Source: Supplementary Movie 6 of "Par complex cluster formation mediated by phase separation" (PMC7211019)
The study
The authors work with purified Par3 and Par6β, with COS7 cells and with Drosophila neuroblasts, and ask how the Par proteins become locally concentrated when a cell polarizes.

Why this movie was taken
It is a fluorescence recovery after photobleaching (FRAP) test on purified protein; there are no cells. Par3N is a rat Par3 fragment (the N-terminal domain plus PDZ1-3), made in bacteria. Green is iFluor 488 dye attached to Par3N; round green bodies are Par3N droplets in aqueous buffer. A 488-nm laser is used to bleach the dye. Confocal microscope, room temperature, single panel. This appears to be the sample without Par6β (Supplementary Movie 7 is the one with Par6β), although the methods describe only the mixture. The paper does not say which droplet in the field is bleached. The printed clock runs from 00:00:00 to 00:02:25, probably h:min:s, so about 3 s per frame over 51 frames; whether its zero is before or after the bleach is not stated. No scale bar.

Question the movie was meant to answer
What happens to the fluorescence of a Par3N droplet after it is bleached, and over what time?

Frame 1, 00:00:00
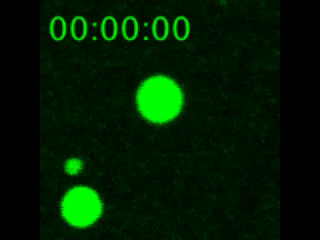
Purified Par3N has separated into two coexisting phases: dense droplets and a dilute solution around them. From other work, the Par3 N-terminal domain joins head to tail into oligomers, so each assembly carries many copies of the PDZ domains, which also bind partners such as Par6β. That multivalency probably holds the dense phase together, through contacts that may keep breaking and re-forming.

The iFluor 488 label shows Par3N strongly concentrated in two large droplets and one small one, with little in the surrounding buffer. The round outlines suggest surface tension acting on a liquid, or at least on material that was liquid when it formed; roundness alone cannot show that molecules still move inside. The small droplet sits close to a large one without having fused. Its weaker signal probably reflects its being thinner than the optical section or slightly out of focus, rather than less concentrated protein.

No droplet looks bleached, so this is most likely the pre-bleach state. Bleaching will destroy dye without removing protein, so any recovery must come from unbleached Par3N moving in, from the rest of the droplet or from solution. The large droplets look saturated at this display setting, which could hide internal differences or modest intensity changes.

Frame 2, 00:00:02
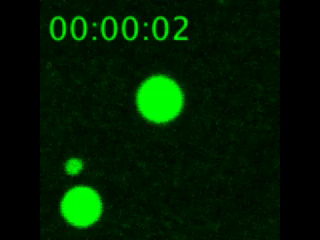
The Par3N droplets did not visibly change over these 2 s. Both large droplets keep their size, outline and strong iFluor 488 signal, and the small one still sits beside its neighbour without fusing. No droplet has lost its dye, so this still looks like the pre-bleach baseline, with the clock probably starting before the bleach.

A steady droplet need not be a static one: Par3N molecules could be exchanging between the droplet and the solution, or moving around inside it, at balanced rates. Because labelled molecules replace identical labelled molecules, that traffic is invisible until bleaching makes one group dark. The droplets also stay in place, so they have probably settled on the glass, and a later loss of signal would be hard to blame on drift. Saturation still limits what this baseline can say about small intensity losses from imaging.

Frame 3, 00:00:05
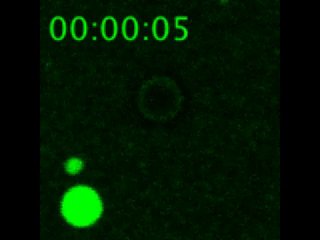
The bleach has now happened: the isolated large Par3N droplet lost almost all its iFluor 488 signal between clock 2 and 5 s, confirming the earlier frames as baseline. Its protein should still be there, carrying dead dye; the core is now darker even than the dilute solution. The other two droplets keep their signal, so the loss is local laser damage rather than dissolution or general fading.

Because essentially the whole cross-section went dark, little fluorescent Par3N remains in this plane to spread sideways. Recovery must come mainly from the dilute solution across the interface, or from any unbleached material above or below the plane.

A faint ring, brighter than the solution, marks the droplet's edge around the darker core. It could be the first unbleached Par3N entering from solution, or rim dye that escaped bleaching. The solution just outside the edge is about a quarter dimmer than solution farther away, and the unbleached large droplet has no such dark shell. Either bleaching reached beyond the edge, or the droplet is already taking labelled Par3N from the nearby solution and releasing dark molecules into it. Both make a spared rim less likely and favour entry. Inward spread of the ring would support exchange.

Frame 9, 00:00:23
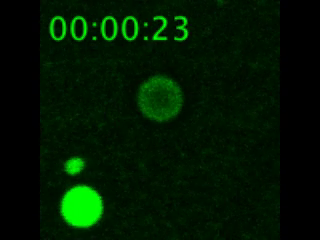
The bleached droplet is taking up fluorescent Par3N, and the signal spreads from its edge inward. Over these 18 s the rim brightens steadily and the bright zone widens, while the core fills later and stays dimmer. A leftover rim of unbleached dye, simply spreading inward, should have faded as it spread. This rim gains signal, so labelled protein must be entering the plane, most simply from the dilute solution across the interface, though material above or below may contribute. Dye recovering in place would not readily explain the inward spread.

The droplet does not grow, so bleached Par3N is probably leaving as labelled molecules enter, as expected if the contacts between molecules keep breaking and re-forming. The lasting edge-to-core gradient suggests that newcomers take many seconds to mix through the dense interior.

Recovery is partial and still rising, with no plateau. The large reference droplet remains saturated, so the recovered fraction cannot be read from it.

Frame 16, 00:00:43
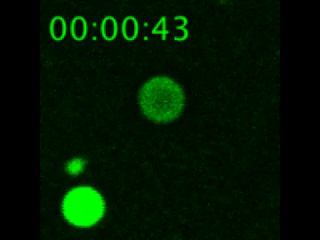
Labelled Par3N keeps entering the bleached droplet and working toward its centre. Over these 20 s the rim brightens further and the core rises about as much, but the core stays dimmer. This edge-to-centre gradient argues against fast internal mixing: if entry alone were slow, the droplet would brighten almost evenly, as theory predicts (PMC11424094). Probably, repeated binding between multivalent Par3N assemblies slows each molecule's passage through the dense phase.

Entry also seems limited. A rim in rapid balance with a well-supplied solution would regain its brightness quickly, yet this rim is still climbing and remains well below the saturated reference droplet. The solution hugging the droplet is still about a fifth to a sixth dimmer than solution farther away. Labelled Par3N therefore probably runs short at the surface, where bleached molecules are also being released, although slow crossing of the interface could add to the delay.

The dilute solution as a whole also dims by about 15% over this interval, and the small droplet dims by just under a tenth. Focus drift or imaging bleaching could dim both together; dissolution of the small droplet alone would not explain the dimmer solution. The bleached droplet's size barely changes, which still fits exchange rather than net growth. Recovery remains incomplete, without a clear plateau.

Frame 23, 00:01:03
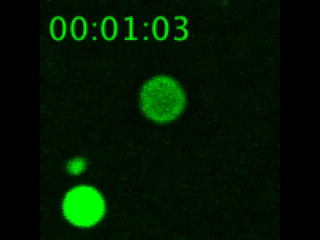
Fluorescent Par3N is now reaching the centre of the bleached droplet in larger amounts. Over these 20 s the core and the outer zone gain about the same amount of signal. The core therefore looks closer to the rim in proportion, now nearly four-fifths as bright, although the absolute difference hardly shrinks. The droplet has no obvious core closed to newcomers, as a solid or fully gelled centre would be. Its centre exchanges protein too, only later, fitting slow passage through a dense network whose bonds keep breaking and re-forming.

The whole section is still far dimmer than the saturated reference droplet, about a minute after the bleach, and the gain has slowed to roughly three-fifths of that in the previous 20 s. A rim that is itself still dim keeps supply or entry at the surface as an important limit, and slow internal passage still matters because the gradient persists. A less mobile fraction spread throughout the droplet is also possible.

The droplet keeps its size, so exchange remains likelier than growth. The small droplet is at most slightly dimmer, within its frame-to-frame variation. If imaging is bleaching dye, the visible recovery underestimates the true exchange.

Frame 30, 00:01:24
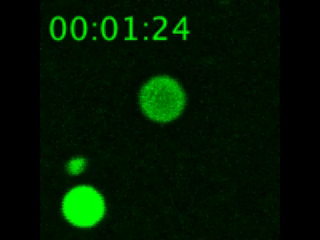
The bleached droplet is still exchanging Par3N, but its net gain of labelled protein has slowed. Over these 21 s its signal rises only slightly, far less than in the first half-minute after the bleach. The core remains a little dimmer than the rim, so newcomers have still not fully mixed through the interior.

Some slowing is expected: as labelled molecules accumulate, more of those leaving are labelled too, so each swap adds less fluorescence. The sparse solution could also limit supply, especially if bleached Par3N released nearby re-enters. A tightly bonded, slowly exchanging fraction, or continued imaging bleaching, could give the same slowdown. This is not yet a proven plateau, so the dim signal cannot be called an immobile fraction.

The droplet's outline holds steady, consistent with balanced entry and exit. The small droplet shows no clear further dimming, which weakens the idea that it is steadily dissolving or bleaching.

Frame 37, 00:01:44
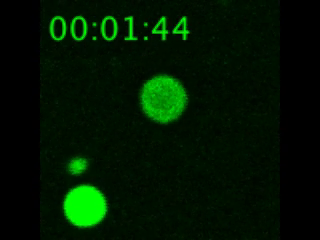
Labelled Par3N is still entering the bleached droplet, at about the same slow pace as in the previous 20 s. The whole section gains roughly a tenth of its signal. The centre gains about as much as the outer zone, although it flickers more, and it remains dimmer.

The steady pace is informative: the recovery slowed sharply in the first minute, but it is not now tapering toward a plateau. A slow supply from the sparse solution, or slow exchange of more tightly bound Par3N, could feed such a steady tail.

The gradient, about 100 s after the bleach, matters too. If every Par3N molecule could move and exchange had finished, rim and core should match, unless the core looked dimmer even before the bleach, which saturation would have hidden. Either labelled molecules are still working inward through repeated binding and release, or some of the protein at the centre is held in longer-lived contacts. Because the core keeps gaining in step with the rim, it is not sealed.

The bleached droplet keeps its size, as balanced exchange predicts. The small droplet may be slightly dimmer, so imaging bleaching, focus drift or dissolution cannot be set aside.

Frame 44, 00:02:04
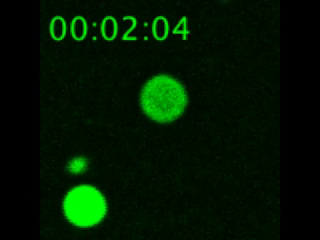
Labelled Par3N is still working its way into the middle of the bleached droplet. Over these 20 s the centre gains roughly a tenth of its signal and the outer zone about half as much in proportion, so the two stand slightly closer together. The centre's gain holds across the later part of the interval despite flicker, so it is probably real.

This late filling shows that Par3N at the centre is still being replaced, so most of it cannot be permanently locked in place. Slow, unfinished mixing explains the filling, with molecules repeatedly binding and releasing as they move inward. A slowly exchanging share of the central protein would also give a late gain. An edge-to-centre difference remains, so either mixing is not complete or the centre looks inherently dimmer.

Two minutes after the bleach, the droplet is still far dimmer than its saturated neighbour. Entry from the sparse solution probably still limits the recovery, although a poorly exchanging fraction spread throughout would also keep it dim. The droplet's size holds steady, and the small droplet shows no clear further loss.

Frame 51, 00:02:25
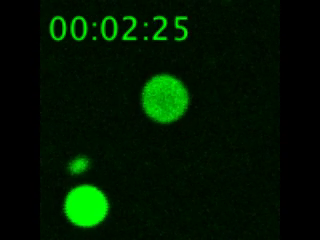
The bleached droplet is still gaining labelled Par3N at the end of the recording, about 140 s after the bleach. Over these 21 s its signal rises by about 8%, most clearly toward the edge, and the centre stays somewhat dimmer, at about 86% of the outer zone. The evening-out I described at 2:04 has therefore not clearly continued. Fresh molecules at the edge probably still arrive about as fast as slow binding and release carries earlier ones inward.

The movie thus shows a dense phase that gains fresh protein right through to its centre, fastest in the first half-minute and then at a slow, nearly steady pace since about 1:03. The droplet widens by only about 2 to 3% during recovery, far too little to account for the gain, so replacement of bleached molecules remains the best explanation. This favours a dynamic, viscous condensate over a solid aggregate, although recovery alone cannot prove that a body is liquid (PMC9758202).

Recovery is incomplete. Because the pre-bleach signal was saturated, the visible recovery, about 70% of the clipped baseline if the display is linear, is an upper limit. No plateau appears, so an immobile fraction cannot be read, and scarce labelled protein in solution could explain the slow tail equally well.

The small droplet dims and narrows again in this last interval, and the solution also dims slightly, so focus drift or imaging bleaching may be lowering the apparent recovery.

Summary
Purified Par3N forms dense droplets in a dilute solution. The droplets are probably held together by head-to-tail N-terminal oligomers, known from other work (PMC5583741), and other multivalent contacts that break and re-form. Through clock 2 s the droplets look steady, which hides any molecular traffic. By 5 s the laser has destroyed the dye across nearly the whole section of the isolated large droplet, leaving a faint rim and a dark shell of solution just outside it, while the other two keep their signal.

Labelled Par3N then returns from the edge inward. The rim brightens strongly by 23 s, and the core follows, with rim and core later gaining at similar rates. From about 1:03 the gain is slow but nearly steady, and it continues to 2:25, when the centre is still dimmer. The bleached droplet widens by only 2 to 3%, so bleached molecules probably leave as labelled ones enter.

Exchange can be limited by supply from solution, by crossing the interface or by mixing inside (PMC11424094). The edge-to-centre gradient points to slow passage inside. The dark shell, which fades over more than a minute, suggests that labelled Par3N is also scarce at the surface. The movie cannot apportion the delay among the three.

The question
A bleached Par3N droplet regains fluorescence substantially but incompletely over about 140 s, fastest in the first half-minute, then slowly, and from the edge to the centre. The movie clearly shows recovery and its course; it answers the timing and extent only partly. The frames at 0, 5, 23 and 43 s, 1:03 and 2:25 show baseline, bleach, inward filling and continuing rise. The display saturates before the bleach and in the large reference droplet, so only limits can be read, if the display is linear: the visible recovery by 2:25 is at most about 70%, and half-recovery comes no sooner than about 70 s after the bleach. No plateau appears, so a final level or immobile fraction cannot be read, and dimming by focus drift or imaging could lower the apparent recovery. Exchange with solution is the likeliest source, although unbleached material above or below the plane may contribute.

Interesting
1. The small droplet loses about a fifth of its signal or slightly less and narrows, so its early slight elongation becomes clearer. Its large neighbour widens by about 4 to 5% along one axis only. Protein might be passing from small to large (Ostwald ripening), but growth of a liquid sphere should widen it in all directions, so focus drift, imaging bleaching or surface wetting are at least as likely. Low confidence. Test: z-stacks of droplet volumes at unsaturated gain and low light.

2. The solution around the droplets dims by roughly 30%, mostly between about 20 s and 1 min. The fall is clear; its cause is not. Imaging may be bleaching the dilute phase, protein may be leaving it, or focus may be drifting: in the companion recording with Par6β the solution also dims, then partly brightens near the end as a faded out-of-focus speck returns. Real loss of labelled protein would starve recovery. High confidence in the fall, low in any cause. Test: measure the dilute phase with and without a bleached droplet, varying the imaging interval and holding focus.

3. The edge-to-centre difference hardly shrinks in absolute terms after about 23 s, although recovery slows about threefold. Simple diffusion at one constant rate predicts that the difference should shrink as recovery slows. A slowly exchanging share of Par3N at the centre, or a centre that looks dimmer for optical reasons hidden by saturation before the bleach, could sustain it. High confidence in the gradient, low in the cause. Test: record an unsaturated pre-bleach profile, bleach a small central spot, compare droplet sizes, and use a Par3N mutant defective in oligomerization, if it still forms droplets.

